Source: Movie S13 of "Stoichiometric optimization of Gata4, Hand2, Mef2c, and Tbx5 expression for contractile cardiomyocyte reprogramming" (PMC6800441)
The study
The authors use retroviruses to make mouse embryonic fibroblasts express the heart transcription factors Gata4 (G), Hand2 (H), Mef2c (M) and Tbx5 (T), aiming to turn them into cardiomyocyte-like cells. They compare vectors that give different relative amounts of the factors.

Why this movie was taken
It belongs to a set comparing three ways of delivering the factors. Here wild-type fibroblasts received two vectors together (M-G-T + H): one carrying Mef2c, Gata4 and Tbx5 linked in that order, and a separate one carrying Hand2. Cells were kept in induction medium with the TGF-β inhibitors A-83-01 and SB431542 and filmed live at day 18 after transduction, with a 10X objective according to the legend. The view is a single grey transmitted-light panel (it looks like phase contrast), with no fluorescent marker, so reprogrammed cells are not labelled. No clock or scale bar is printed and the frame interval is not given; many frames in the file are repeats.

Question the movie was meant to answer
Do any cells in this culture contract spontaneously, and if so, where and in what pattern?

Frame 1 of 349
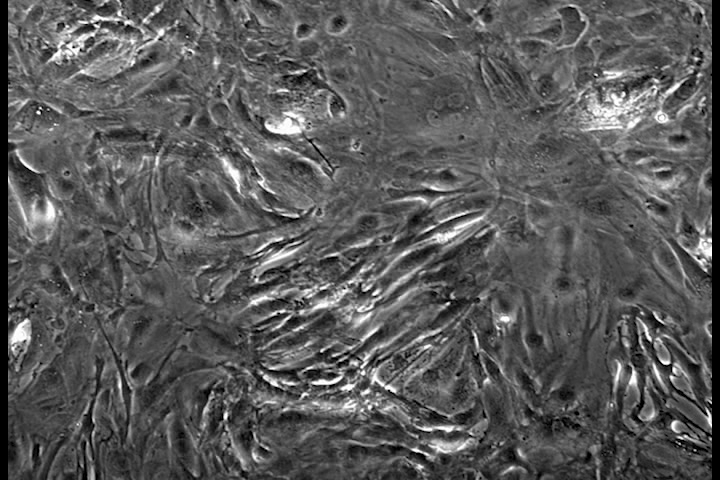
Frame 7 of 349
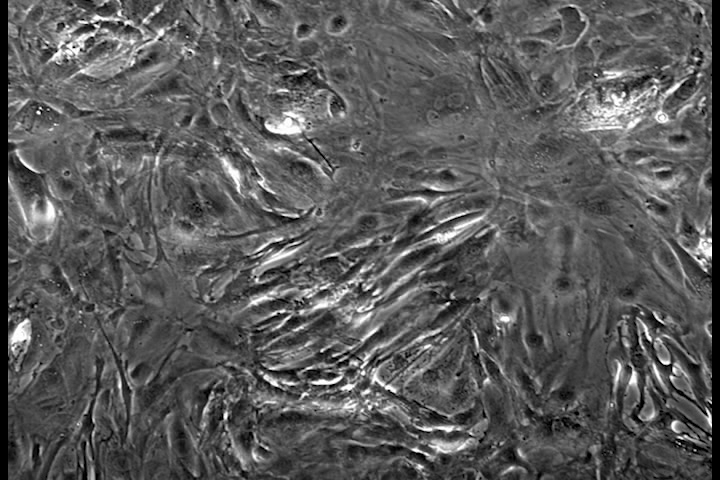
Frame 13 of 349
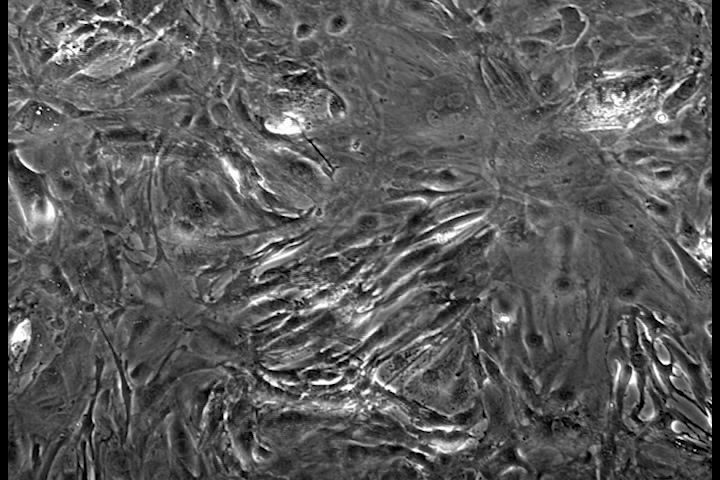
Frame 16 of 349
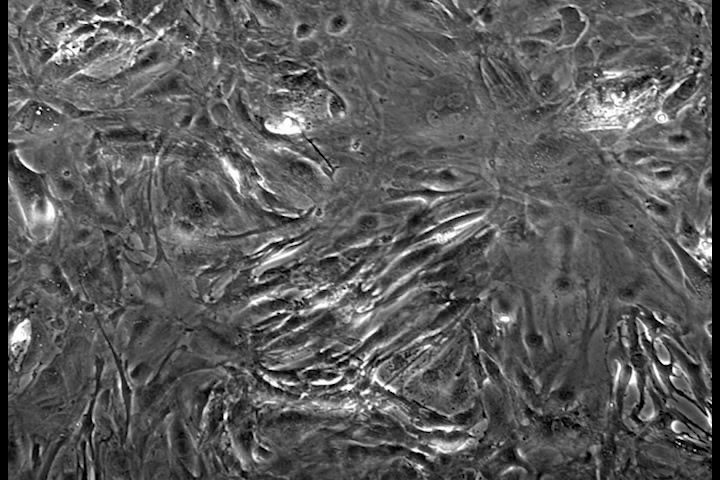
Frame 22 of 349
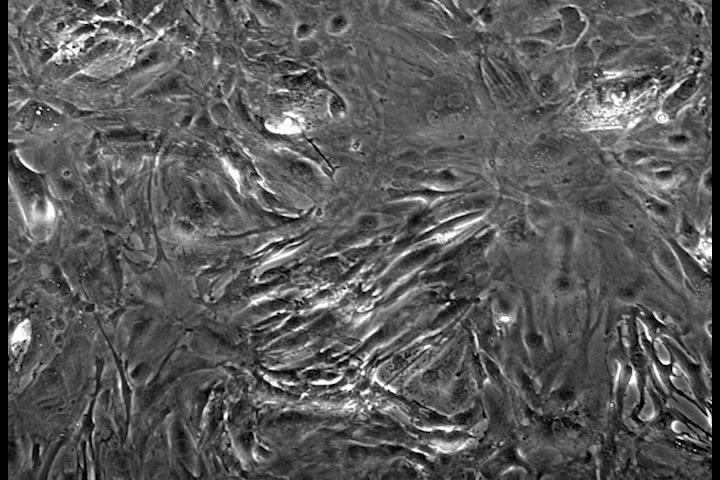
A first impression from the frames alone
Several separate foci may share one period of about 18-20 frames, with fixed phase offsets. The notes conclude that there is no common rhythm, but beats taken together suggest a shared period in several foci. Approximate times from the notes: cluster near 13, 31, 67, 85 and 104; lower flank near 13, 29, 44-47, about 70, 88 and 106; bundle half early in the clip, then in 22-29, at 44, in 59-74, at 82 and at 97-101; bright granular cell releasing in 16-22, 29-44, 44-59, 74-80, 95-97 and 112-116. The lower flank repeatedly peaks with the cluster or a few frames after it (13, 29-31, 88, 106). Different phases do not prove independent pacemakers: slow conduction, or coupling through a poorly coupled sheet, would also give constant delays. The mid-bundle cells, at about 15 frames, would be the exception. Similar intrinsic rates at one temperature and medium are the simpler alternative, and about six cycles cannot exclude it.

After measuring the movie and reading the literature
Beating patches show no proven shared rhythm
Four patches of reprogrammed cells do beat at roughly the same rate in a 4-second clip, but one of them slips by about half a beat against the other three, and the steadiness of those three is no better than unlinked patches of similar rate would show by chance.

Tests that could not be run come first: there is no long record, no calcium or voltage signal and no pacing or gap-junction block, so cause is untested. The file is one 116-frame clip looped three times, with 39 distinct pictures and about six beats per focus.

The first reader suggested that four patches of reprogrammed fibroblasts share one period with fixed delays. The beats are real. After removing a whole-field shake that itself peaks near 20 frames, displacement traces reproduce the reader's times in all four patches. Mean intervals are 18.7 (with one cluster beat inserted), 19.1, 19.1 and 21.1 frames, and cannot be told apart (p=0.21).

The fixed delays hold in only 3 of 6 pairs. The mid-bundle slips 0.30-0.65 cycle against all three others, whichever region size or threshold is used. Joint coherence of the four is what independent beat trains of the same rate and irregularity give (p=0.33-0.63). That test would catch true locking 84% of the time with one frame of lag jitter, and 30% with 1.5. The refractile cluster, granular cell and lower flank drift 0.16 cycle or less. This too matches chance (p=0.34), but power falls to 17% at one frame, so coupling among these three is neither shown nor excluded.

Other patches in the field have different periods, about 15, 16.5 and 36 frames. Only 2 of 7 tested differences, both involving the lower-left patch, survive correction.

Movie S14 is a 20X film of the same bundle. There flank and mid-bundle slip 0.58 cycle, and coherence of three bundle foci is at chance (p=0.65) with 98% power at one frame. Both foci run 1.22 times faster than in S13, with their period ratio unchanged; this common change is unexplained and may reflect temperature or time base. Two left cells run slower, but with two intervals each this is not significant. The cluster and granular cell are outside S14.

My reading, inferred, is that patches pace themselves at similar intrinsic rates (about 75%); that all four are not locked is firmer (about 95%).

The source text read reports counts of beating loci, not timing; Fig. S3 could not be displayed, but its legend describes a count. Another GHMT paper already uses differing beat frequencies to tell beating cells apart, and imperfect synchrony through fibroblasts is known. The result is ordinary.

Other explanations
1. All four foci locked with fixed delays (<5%). For: equal mean periods (p=0.21). Against: mid-bundle drift in 3 of 3 pairs; S14 drift; chance-level coherence. Four-focus power 99.7, 84 and 30% at 0.5, 1 and 1.5 frames of jitter.
2. Coupling of some of cluster, granular cell and flank (about 20%). For: 3 of 3 pairs drift 0.16 cycle or less. Against: same as equal independent rates (p=0.34); needs an inserted cluster beat; the 34-frame gap is shorter than two other cluster intervals (about 39). Low power, so open.
3. Beats produced by jitter, looping or repeated frames (<3%). For: jitter peaks at 20.3 frames. Against: beats persist locally after its removal and correlations with jitter are -0.14 to 0.25 for these regions.
4. Cluster drives the left cell 2:1 (<5%). For: 3 of 3 left-cell beats fall within 2 frames of cluster beats. Against: three beats, p=0.44, picked after looking at many pairs.

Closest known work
Nearest: PMC6382796 (opened by keyword). In GMT/GHMT cultures it separates individual beating iCMs by 'differences in beating frequency'. Same: neighbouring iCMs beat at different rates. Left as new: only phase measurements in this one field.
PMC4579788 (opened by keyword): action-potential frequency varied among iCMs made with A83-01; gap-junction development mentioned. Differs: isolated cells, day 9.
PMC3123623 (opened by keyword): cardiomyocytes beat independently when apart; synchrony through a fibroblast can be lost for up to 30 beats. Differs: primary cells on a chip.
PMC517946 (opened by keyword): independent rat myocytes synchronise about 90 min after contact.
PMC8178324 (search abstract only).

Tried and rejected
Longer record: none, the clip loops. Jitter as the source of beats: rejected. All pairs against renewal surrogates: 5 of 78 in S13 have p<0.05, about what chance gives, and 0 survive BH at 10%; S14 0 of 36. The two left cells, the visible example of a steady lag (6.3-7.5 frames in S13, 3.2-3.8 in S14), are not significant after correction either (p=0.022, 0.079; 2 intervals), and their lag halves between films, so this is only a weak positive control; the simulated locking is the better one. Inserting a cluster beat in favour of the claim: p=0.41, 0.58, 0.81 against granular, flank, mid. My first report said the drift was 0.42-0.56 and that the test excluded a shared rhythm broadly; a check widened the range to 0.30-0.65 and showed that the three steady foci are underpowered. S14 reduced to S13 scale reproduced beat times within about one sample for five foci, but gave extra or shifted beats in the upper-left bundle, so that focus is weaker evidence. Flow near 3.2 Hz in flat areas after frame 77 is unexplained.

